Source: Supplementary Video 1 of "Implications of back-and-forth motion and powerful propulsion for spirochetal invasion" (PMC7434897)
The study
The authors film single Leptospira cells in a thin glass flow chamber where liquid medium lies directly against a gel, a stand-in for host skin exposed to contaminated water. They also measure swimming force with optical tweezers, which are not part of this movie.

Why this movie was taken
It is an example of one cell of the non-pathogenic species Leptospira kobayashii at the border between motility medium (potassium phosphate buffer) and 1% agar. Imaging is dark-field, with no fluorescent marker: objects that scatter light, such as the thin spiral cell body, look bright on a dark background. Single panel; printed labels mark the liquid (upper left), the agar (lower right) and the border (a white line at lower left). The methods give a camera rate of 250 frames per second for border recordings; the playback speed of this file is not stated. No clock or scale bar is visible.

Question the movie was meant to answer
How does a Leptospira cell move when it is at the boundary between liquid and gel?

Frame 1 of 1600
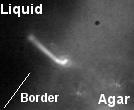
The system is a single Leptospira kobayashii cell, a thin right-handed helical cylinder driven from inside. In Leptospira generally, one short, stiff flagellum is anchored near each pole and lies in the periplasm, between the cell cylinder and the outer membrane. Rotary motors powered by ion flow turn these filaments. Each filament bends its end of the cell into a hook or a spiral that gyrates, while the cylinder counter-rotates. A swimming cell usually leads with a spiral end and trails a hook; with hooks or spirals at both ends it tends to rotate in place, and motor reversals switch the ends. The helical body is thought to gain traction in gels, where a polymer network limits slip. The experiment asks whether a cell meeting agar enters, turns back or stalls.

Here the cell lies across the interface, roughly perpendicular to the border, with its straight portion toward the liquid and its agar-side end sharply bent. That curvature fits a hook or spiral shaped by the periplasmic flagellum, although pressing against the gel could add to it. The fainter liquid-side end is probably tilted out of focus, so its shape is unclear. A single frame cannot show whether the motors are turning or which end leads.

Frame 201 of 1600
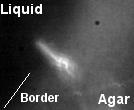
The cell is probing the agar side again and again but making little lasting headway. Four times it creeps forward and then backs off more quickly, by about 15–35% of its length each time, and both ends move, so the whole body travels. Each advance ends with a faint tip pointing into the gel; each withdrawal removes the tip and leaves a nearly straight body with a short or compact front. A bend caused only by pressing on the gel would not explain these repeated changes well, whereas a pole gyrated by its periplasmic flagellum could.

The liquid-side end alternates between straight and hooked to either side throughout, as expected of a rotating hook. Brief motor reversals could cause the shuttling, and in other work Leptospira reverses more often in viscous media (PMC8837006), but slipping or elastic push-back from the gel could also contribute. By the end the cell lies less than a fifth of its length farther toward the agar, its front smeared by gyration or defocus, so this reach is not yet evidence of entry.

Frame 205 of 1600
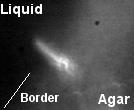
The cell holds almost the same posture over this very short step and neither enters the gel nor backs away from it. The agar-side half keeps its sharp bend and faint tip in nearly the same place. The liquid-side end becomes a little fainter and broader, as it would if the hook there were tilting out of focus, but this is too close to frame-to-frame flicker to count as a change in end shape or motor direction.

The steadiness does not show that the motors have stopped, because so short an interval sits near the turning point of an advance. The bend persists within the haze, which is therefore probably due more to defocus than to fast gyration, the two explanations left open earlier.

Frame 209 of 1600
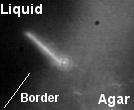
The cell has backed out toward the liquid, shifting by roughly a quarter of its visible length along its own axis. Both ends move the same way while fixed marks in the field stay put, so this is displacement of the cell, not of the stage or only a change of shape. The earlier reach toward the gel was therefore not maintained.

The agar-side end, recently a sharp bend with a faint tip, is now a compact bright spot, probably a hook or spiral seen nearly end-on as it gyrates out of the focal plane. The rest of the cylinder is straight and sharper, as if it had levelled into focus. The withdrawal is abrupt but resembles the earlier ones in size and direction. Motor reversal could drive it, with the liquid-side end now leading, while slipping or gel recoil could also explain it.

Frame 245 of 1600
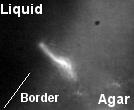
The cell has reversed its retreat and is now driving back toward the agar, advancing about a third of its visible length in small steps. The liquid-side end follows, so the whole body moves, although part of the agar-side reach comes from that end opening out of its compact spot into a broad, curved shape with a tip directed into the gel.

The trailing end bends to one side, shrinks to a spot, bends to the other side and then looks straight again, as expected if its hook gyrates. With the broad front end probably a spiral, this fits the usual swimming arrangement of leading spiral and trailing hook, though the handedness cannot be read here.

The gradual gain points to flagellar propulsion against resistance. The retreat covered a similar distance in about a tenth as many frames, the same slow-forward, quick-back pattern as in the earlier attempts. That asymmetry fits a cell that works against the gel going in and meets little resistance coming out, whether a motor reversal or recoil starts the withdrawal. Entry remains unproven, since the cell could be sliding along the gel surface.

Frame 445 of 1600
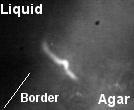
The cell reaches farther toward the agar, holds there, and then backs off before pushing in again. It first slips back by about an eighth of its length and regains it. For much of the interval it then hardly travels, with most of its length past the drawn border, until it withdraws in two steps. After the second the tip beyond the kink has nearly vanished and the body lies about 30% of its length back. By the end the cell has recovered almost all of this loss.

The broad, hazy front has sharpened into a kink with a tip pointing into the gel. If the drawn border is extended, the kink lies about 40% of a cell length inside the agar side, where the gel's scattered light levels off, and it keeps its place even as both ends move. A freely gyrating spiral should keep changing its projected shape, so the gel probably constrains the body there, although a spiral caught at one phase could look similar. The trailing end keeps changing its curve, so its motor is probably running.

During the hold, the gel's resistance probably balances thrust. The tip may enter the gel, but it is not firmly lodged, because the cell can pull it back.

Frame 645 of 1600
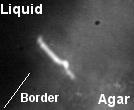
The cell is trying repeatedly without getting farther. After a brief hold near its deepest reach it withdraws and pushes in again five times, each withdrawal a fifth to a third of its length. Both ends recede together in a few frames and then creep forward over a longer stretch, so this is travel of the body, not only tilting. The net result is a loss of roughly a tenth of its length.

The kink keeps its place while the segment beyond it shortens to almost nothing and comes back. A bend that stays fixed in space while the cylinder slides through it suggests contact with a gel pore or surface edge. The re-emerging front does not always take the same line: for a few attempts it turns more steeply aside, with a bright tip curling back, and then it returns to its earlier direction. A gyrating end that meets a different opening at each push could do this.

The liquid-side hook switches its bend from side to side, so its motor is probably turning. Brief motor reversals would explain paired advances and withdrawals well, but motor direction is not visible and lost grip remains possible.

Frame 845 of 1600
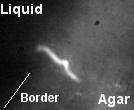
The cell keeps shuttling through a kink that stays fixed, and it ends by regaining roughly the tenth of its length lost earlier. Six times the agar-side segment shortens and fades while the liquid-side portion lengthens, and each time the change then reverses. Each withdrawal covers about 15–20% of the cell's length and usually takes fewer frames than the advance that follows. In the last step the tip reaches farther into the agar than at the start, and the liquid-side portion shortens beyond what its new hook alone would explain.

A cylinder sliding both ways past a stationary bend is hard to explain by a spiral carried with the cell, so this strengthens the idea that a gel pore or surface edge holds the bend. Tilting may still account for some of the fading.

The liquid-side hook has swung to the opposite side, so its motor is probably still turning. The regular alternation fits brief motor reversals at least as well as fluctuating grip on the gel. Because the kink itself has not advanced, this is a small forward slide, not clear entry.

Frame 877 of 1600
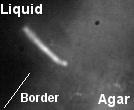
The cell first loses a little of its forward gain by slipping back through the stationary kink. The segment reaching into the agar shortens while the liquid-side portion lengthens, and the hook there swings between straight and bent, so its motor is probably still turning.

The cell then withdraws its front altogether. In a few successive steps it moves about 40% of its visible length toward the liquid and becomes almost straight, with its agar-side end, only slightly bent and bright-tipped, at the former kink site. Both ends travel and the visible length is nearly unchanged, so it has not merely tilted. Sliding out of a pore or off a surface edge would remove the kink in just this way.

This is the same kind of withdrawal as before, only longer, and it takes the cell back to about where earlier withdrawals ended. A motor reversal could drive it, with the liquid-side end leading through open liquid, although elastic recoil could help to start it.

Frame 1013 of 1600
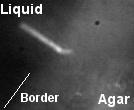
The cell makes two different attempts and then leaves the front site. It first holds almost still for many frames with a short hook at the kink site; with hooks at both ends it may be rotating in place, but that cannot be read here. It slips back briefly and returns, and now its front doubles back instead of entering: the agar-side end brightens without advancing while a faint tip folds toward the liquid beside the body. The liquid-side portion shortens slightly, as if body length were sliding into the bend. Gel resistance probably turns the front back, although the periplasmic flagellum could form such a hook unaided.

The fold then opens and the cell backs out by nearly half its length over a series of steps, its straightened front clear of the former bend. It swims partly back, and a short tip again points toward the agar, but about a sixth of a cell length farther along the border while fixed marks stay put. Withdrawal has therefore moved the cell to a new place to probe. Entry still is not shown.

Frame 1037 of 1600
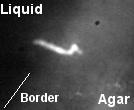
The cell is driving forward again, and its front threads a zigzag path instead of pushing straight into the gel. It first straightens and slips slightly toward the liquid. Its body then bows one way and the other, as a curved cell might when rotating or loaded against resistance, and its agar-side end swings to the opposite side.

From then on the first bend stays nearly fixed while the liquid-side portion shortens by more than a quarter of the cell length. A second bend appears ahead of it, with a new tip extending beyond toward the agar. The cylinder therefore appears to be sliding through the bends, as if guided by gel pores or surface irregularities. A leading spiral seen from the side could also look like this, especially as the front comes into focus.

The liquid-side hook changes sides, so its motor is probably turning. The gain is fast at first and then slows, as expected if drag rises once the front is confined. Most of the cell's reach now lies past the drawn border, but whether it is inside the gel or over a sloping surface cannot be told.

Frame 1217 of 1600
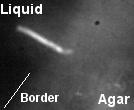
The cell works its front through the zigzag path in repeated attempts, then backs out. Four times it withdraws by about 15–25% of its length and pushes in again, while its first bend holds nearly fixed. In the first attempts the tip beyond the second bend points to one side. After a longer withdrawal removes that tip, the front re-emerges pointing the opposite way, and later attempts follow this new line and add a small third bend. Backing off therefore gives the front a fresh direction, probably because its gyrating end meets the gel at another angle. Fixed bends with a changing tip fit a body constrained by the gel or its surface, although a leading spiral repeating its phase could look alike.

The liquid-side hook also changes sides throughout, so its motor is probably turning.

The cell then backs off in two successive steps by more than a third of its visible length. It straightens and turns toward its earlier orientation, its slightly bent agar-side end near the former first bend. Motor reversal or release of the front from the gel could explain both the straightening and the retreat, and the forward progress has not become lasting entry.

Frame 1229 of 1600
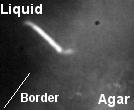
The cell is pivoting about its agar-side end rather than moving forward or back. The kink and the faint tip beyond it stay almost fixed, while the straight liquid-side portion swings through roughly 10–15 degrees, turning more steeply toward the border. The short tip segment keeps its direction, so the kink sharpens. A hook carried rigidly with the cell should have turned with the body, so this suggests that the gel or its surface holds the front and acts as a hinge. A gyrating hook caught at similar phases could still mimic it.

The liquid-side end goes from nearly straight to curved one way, then hooks the opposite way as the body bows and swings. Its motor is therefore probably running, with the rotating hook supplying sideways force on a body that cannot advance freely. The slight shortening of the liquid-side portion is largely explained by this hook and perhaps tilt, so it is not evidence of entry.

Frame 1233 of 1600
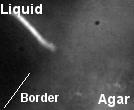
The cell has let go of the gel and is backing into the liquid, ending the hinge-like hold described in the last note. The agar-side end first withdraws to about where the kink had been, its short bend now turned to the opposite side. It then pulls clear of that site, for a total retreat of roughly a third of the visible length. The liquid-side end moves outward too, so the whole cell is displaced rather than folded or tilted.

Losing the fixed kink as the tip comes free fits a front that was held by a pore or surface edge and slid back out. Its blunt, faintly forked end is now probably a hook or spiral gyrating partly toward the viewer. Elastic recoil could start such a release, and a motor reversal making the liquid-side end lead could continue it. Almost the whole cell now lies on the liquid side of the drawn border, so it has abandoned this attempt completely.

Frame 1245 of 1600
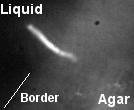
The cell has ended its retreat and is swimming back toward the agar, probably because the motors have returned to a state in which the agar-side end leads. It first barely moves while that end broadens and blurs, as expected of a spiral or hook gyrating through the focal plane. The cell then advances in growing steps by roughly a third of its visible length, about as far as it had backed out. The liquid-side end follows, so this is travel rather than stretching or tilting.

The leading end bends sharply aside, then opens into a gentle S-curve continuous with the bowed body. No bend stays fixed in space, so the gel probably does not grip the front at this stage.

This gain is much faster than most advances against the gel and similar in speed to the withdrawals, and recoil cannot drive motion toward the agar. Swimming alone can therefore produce steps of this size, which makes motor reversal a sufficient explanation for the quick retreats, though not a proven one. Renewed contact is likely, but entry is not shown.

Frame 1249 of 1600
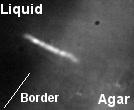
The cell's return toward the agar has slowed sharply. It now swings about its agar-side end, probably because the front has met the gel again. That end stays within a few percent of a cell length of its former place and still bends the same way. The liquid-side end meanwhile sweeps sideways by about a sixth of the cell length, turning the body by 10–15 degrees along the border. It also edges toward the agar, so a small part of the forward motion continues, but the cell neither clearly slides in nor backs out.

The body also loses its bow and lies almost straight. A curved cell rolling about its long axis could look straight when its curve points along the line of sight, and that could account for part of the sweep. Rolling alone should move both ends, however, so the still front suggests contact acting as a hinge, while the liquid-side flagellum probably supplies the sideways force. Over so short an interval, renewed grip is tentative, and a free cell turning around its front remains possible.

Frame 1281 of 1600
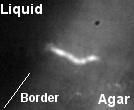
The cell is driving forward again, its front sliding through a bend that forms where the tip had paused and then hardly moves. About a third of the cell now extends beyond the bend, turned roughly 40 degrees along the border but still heading into the agar. The liquid-side end follows by a similar amount, so this is travel, fast at first and then slow. The slowing suggests rising drag as more of the cylinder enters a confined path, and the fixed bend strengthens the tentative idea of renewed contact.

The trailing end repeatedly curves to one side and straightens, so its hook is probably gyrating while the other end pulls. A leading spiral repeating its phase remains possible.

If the drawn border is extended, the bend lies about half a cell length on the agar side and nearly the whole cell has crossed. This bend is also deeper than the kink where the early attempts stalled, so the cell has found a place that lets it go farther. The cell could still be over a sloping gel surface.

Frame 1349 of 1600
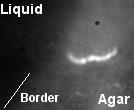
The cell is now threading forward along a zigzag path, with its body following the route taken by its front. Both ends move about a third of a cell length deeper to the agar side, mostly in the first two-thirds of the interval, and contour length changes little, so the whole cell has travelled. The first bend stays put, and two more form where the tip passes and then remain there while the cylinder slides through them. A rigid spiral carried with the cell would move its bends along, so a fixed track in the gel, or a groove on its surface, is now the better explanation.

The tip turns one way, straightens and curves the other way, probably as the leading flagellum gyrates that end into openings. The cell also appears to slip back slightly twice and recovers within a few steps, so the hesitant forward-and-back pattern continues, only with smaller losses. Progress then nearly stops while both ends keep changing curvature, so the motors are probably still turning against high resistance.

The entire cell now lies past the drawn border if extended. This is the strongest sign of entry so far, though its depth is unknown.

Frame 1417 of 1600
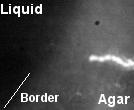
The cell backs up, turns its front aside and then drives forward along a different path. At first its ends change curvature in place, apart from a short slip back that it soon recovers. Then both ends shift about a quarter of the cell length toward the liquid, while the first bend stays put and the cylinder slides back through it. A brief motor reversal or lost grip could cause this.

While withdrawn, the front swings to the opposite side. When the cell regains the lost ground, its front takes this new direction instead of the old one, consistent with its gyrating end finding another opening in the gel or groove on its surface. Probing of this kind by chance would let a cell escape a dead end without steering.

The final advance is fast and sustained: the trailing end moves about two-thirds of a cell length, past the first bend, and the front leaves the field. The bends ahead roughly follow the new route, and the broad, doubled front is probably a spiral. Resistance has evidently dropped, but depth in the gel remains unknown.

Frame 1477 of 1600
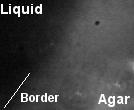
The cell leaves the field on the agar side in bursts, its body still following the bent route its front had taken. The trailing end moves forward quickly, stays nearly still for about half the interval, then makes two more large steps until only a faint haze remains at the field edge. Steady flagellar thrust against uneven gel resistance could produce this stop-and-go motion, as could brief changes in motor state. The trailing hook changes too little during the pause to show which.

The doubled region ahead stays in place while the cylinder slides into it, so it is probably a sharp bend in the path rather than the leading spiral proposed in the last note. This strengthens the idea of a fixed channel or groove steering the cell. The body stays fairly sharp until it exits, suggesting travel mostly along the focal plane. The cell has clearly crossed the border in projection, but its depth in the agar remains unproven.

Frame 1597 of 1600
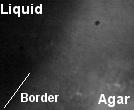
The cell has completed its exit on the agar side and does not come back. The last haze of its trailing end disappears early in this interval, and the field then stays empty while the fixed specks keep their places. Earlier retreats from the border were followed in view, so the lack of a return suggests that forward travel persisted or that the cell became held beyond the field. Neither can be seen, and the cell could also have left the focal plane.

No visible track remains where the body bent. Its route was therefore probably set by pores or surface irregularities too fine to resolve here, rather than by an obvious tear in the gel.

Overall, this cell spent most of the clip in slow pushes and quick withdrawals, about 25 of them, before its front found a passable route. Repeated probing by motor reversal and reversible grip could explain this; a review describes such behaviour at a liquid–gel interface as trial and error (PMC8837006). One cell cannot show how typical it is, and true penetration depth remains unproven.

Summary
One *Leptospira kobayashii* cell works against the border of a gel. In this genus, two periplasmic flagella, one near each pole, turn inside the outer membrane, gyrating the cell ends and counter-rotating the helical cylinder. Here the ends repeatedly change curvature, so the motors were probably turning through most of the clip, although the flagella are not visible. Times are frame numbers because the real time scale is uncertain.

In frames 1–877 the cell made about twenty attempts: it crept forward, often through a kink about 40% of a cell length past the drawn border, and then backed off more quickly, usually by 15–35% of its length. It held near its deepest reach at about 310–390 and 455–490. In frames 877–1233 its front folded back, the cell withdrew and moved along the border, threaded zigzag paths, pivoted about its front and retreated almost wholly into the liquid. It returned by frame 1245, slowed by 1249, then advanced through fixed bends from 1281 to 1349. It backed up, took another direction by 1417, and left on the agar side in bursts soon after 1477. Resistance probably limited progress until its front found a passable route.

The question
The movie answers partly. At the border, this cell did not simply swim in or turn away. It alternated slow pushes with quick withdrawals, some 25 times by frame 1220, then threaded forward along a bent path and left on the agar side (1281–1477), without returning before the end (1597). Frames 1281–1477 are the best evidence of crossing, because both ends travel and the body follows bends that stay in place. Depth is invisible, so the cell may have entered the agar or slid over its surface. Motor direction and handedness cannot be read, and one cell cannot show what is typical or how pathogens differ.

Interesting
First, advances are slow and withdrawals quick (1–877): a typical advance lasts over twice as many frames as a withdrawal. Withdrawals reach about the speed of the cell's freest forward runs (1021–1024, 1240–1246), so swimming in reverse could drive them. Leptospira reverses more often in viscous media (PMC8837006). I am confident of the pattern, less of its cause, since release from the gel could add to it. Imaging both ends fast enough to see spiral and hook exchange would test this.

Second, bends stay put while the cylinder slides through them (about 300–871, 1281–1417). Gel pores or grooves may guide the flexible body. I am fairly confident of the sliding, less of its cause; a repeating spiral could mimic some bends. Three-dimensional imaging with labelled agar would test this.

Third, the front can take a new direction after a withdrawal (1105–1129, and 1393–1405 just before it gets through). Reversible, unsteered probing could free cells from dead ends. Confidence is moderate for the sequence but low for the mechanism. Tracking many cells, including mutants with altered reversal, would show whether backing up predicts escape.

